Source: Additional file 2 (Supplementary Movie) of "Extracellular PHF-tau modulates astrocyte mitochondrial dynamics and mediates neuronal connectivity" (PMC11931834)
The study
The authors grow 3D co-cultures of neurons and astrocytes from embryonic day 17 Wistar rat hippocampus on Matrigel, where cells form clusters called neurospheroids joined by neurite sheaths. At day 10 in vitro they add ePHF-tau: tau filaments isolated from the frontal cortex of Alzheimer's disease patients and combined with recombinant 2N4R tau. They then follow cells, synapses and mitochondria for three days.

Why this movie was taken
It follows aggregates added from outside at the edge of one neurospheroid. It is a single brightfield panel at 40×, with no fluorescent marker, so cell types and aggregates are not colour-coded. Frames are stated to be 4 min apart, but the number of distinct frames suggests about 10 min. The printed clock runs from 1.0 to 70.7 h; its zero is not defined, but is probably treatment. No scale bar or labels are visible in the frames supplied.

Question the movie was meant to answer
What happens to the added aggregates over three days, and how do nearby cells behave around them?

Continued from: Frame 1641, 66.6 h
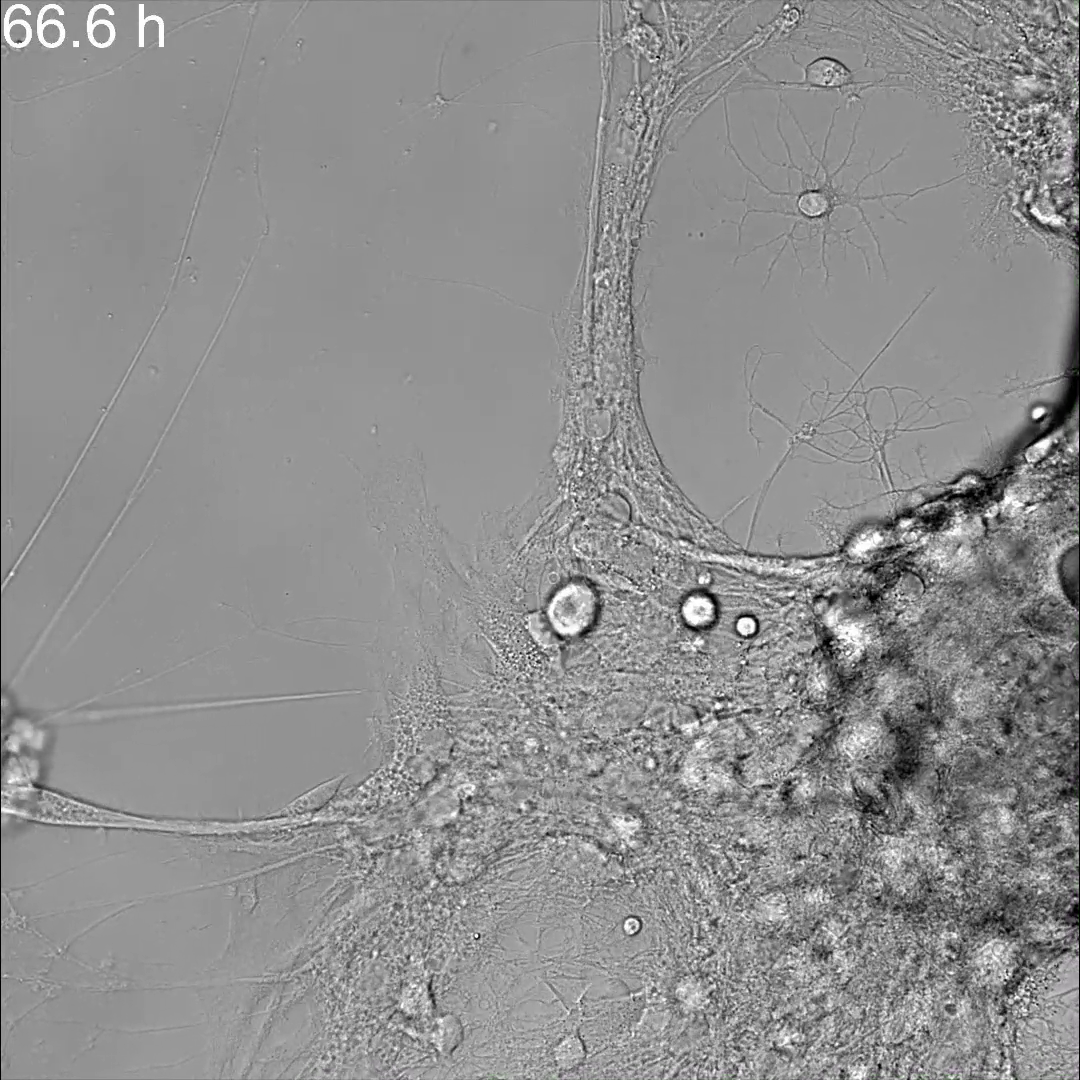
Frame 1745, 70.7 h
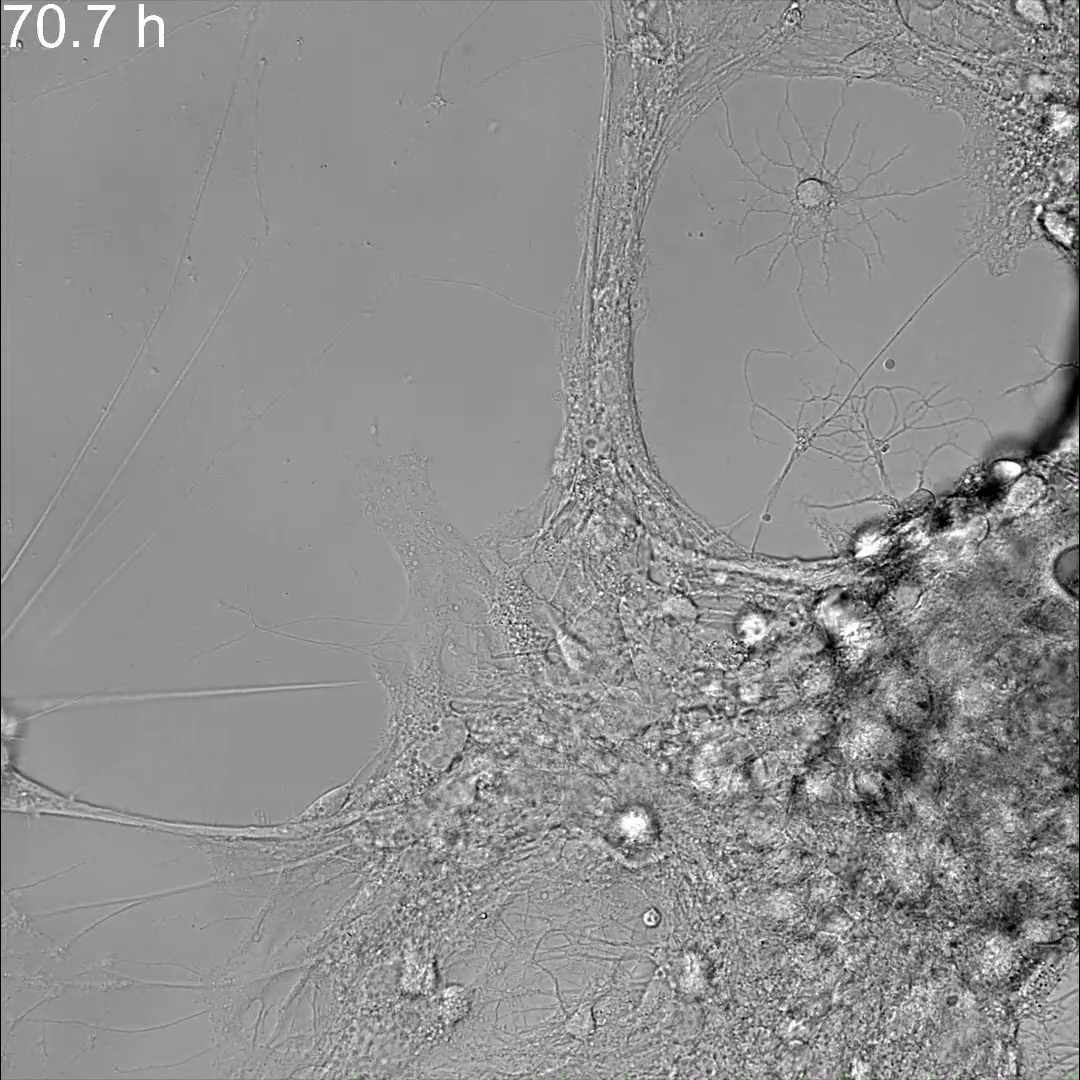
Rounding at this edge is largely reversible. The largest rounded cell loses its refractile halo between 68.3 and 68.6 h, and a flatter cell, later spindle-shaped, occupies its place, so it probably readhered. The two smooth spheres deform by 67.9 h, shift toward the mound, separate and draw together again, leaving one granular body with thin fibres by 70.7 h. My reading of them as dying is therefore weaker: they could be motile cells, though a neighbour dragging or engulfing dead fragments remains possible.

Growth also continues. In the gap, the lower arbor's long, straight process extends to a foamy protrusion from the upper mound, and a fine branch again links it to the star-shaped cell. Below the sheath's base, a ragged veil becomes a broad lamella with a smooth, concave edge, as adhesion and actomyosin tension would shape it.

The large mat clump persists as a broad granular body, now nearer the mound. A separate granular patch deeper in the mat rounds and brightens by about 68 h; it could be a cell rounding up or aggregate being compacted. The aggregate-bearing node slips almost out of view while its cable stays intact. The main sheath also survives, so over three days aggregate was locally gathered, without proof of ingestion or clearance.

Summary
This neurospheroid edge is a mobile, mechanically loaded tissue: cells crawl along neurites that adhere, pull and merge. Foamy cells, possibly phagocytes or motile glia, already patrolled at 1.0-3.6 h, and one divided at 8.3 h, its daughters joined by a bridge until about 9.4 h. Clumps arrived at several places by 3.7 h, as the whole field jumped, so this is probably the tau addition; more landed until about 6.5 h. A small cell's process touched one by about 5.4 h and its body followed. Most clumps then moved little, although a foamy cell pulled one inward at 16.6-17.1 h and it recoiled. The largest open-field clump broke up at 23.8-24.0 h as something drifted past, a mechanical loss. From 32.3 h aggregate gathered in a cell-rich outer node. A foamy cell dragged two open-field clumps at 36.0-38.0 h, and a vacuolated cell towed one to the node by 44.7 h and reeled in the last at 46.0-46.4 h. The node compacted by 51.3 h and was then pulled mostly out of view. Over three days neurites coarsened: the main sheath swung and joined a thick tract, while most fine open-field neurites disappeared. Growth nevertheless continued, with a small cell in the gap developing radial branches.

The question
The movie answers this partly. Added aggregates were touched, dragged, towed and gathered by motile cells, best shown at 36.0-38.0, 39.9-44.7 and 46.0-46.4 h, with compaction at 49.9-51.3 h. The open field is nearly free of clumps at 70.7 h because cells carried pieces into the node and one clump was swept away; no visible digestion is needed. The large mat clump is still present at 70.7 h, displaced toward the mound. Uptake of smaller pieces remains possible. Nearby cells rounded, respread, divided and grew, and one small cell fragmented just after a foamy cell touched it (28.4-29.3 h). Without labels, ingestion and cell identity cannot be shown; without an untreated control, neither neurite loss nor cell death can be attributed to tau.

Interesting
1. Cells move aggregate from outside (36.0-46.4 h). Adhesion and actomyosin may concentrate tau before any uptake. I am fairly sure of the dragging and towing, unsure of the cell types. Division of a foamy cell rules out a neuron for that cell. Fluorescent and pH-sensitive tau would separate attachment from ingestion; blebbistatin would test contractility, and IBA1, GFAP and neuronal staining would identify the cells.

2. Fine neurites give way to a few thick, tensioned tracts between 1.0 and 70.7 h. This could be normal zippering, which in explant cultures is set by the balance of axon tension and adhesion [PMC5478281], or selective loss of fine neurites. I am confident of the coarsening, not of its cause. Vehicle and monomeric-tau controls, sparse axon labelling and laser cutting would distinguish bundling from degeneration and test tension.

3. A small cell in the gap, probably the motile one that entered by 16.4 h, becomes a many-branched star between about 39 and 70.7 h. Migration followed by a radial arbor suggests an oligodendrocyte-lineage cell, with a neuron or astrocyte possible; confidence is low. Staining for OLIG2, O4, MBP, GFAP and MAP2 would identify it, and treated versus control counts would test whether aggregates affect its maturation.

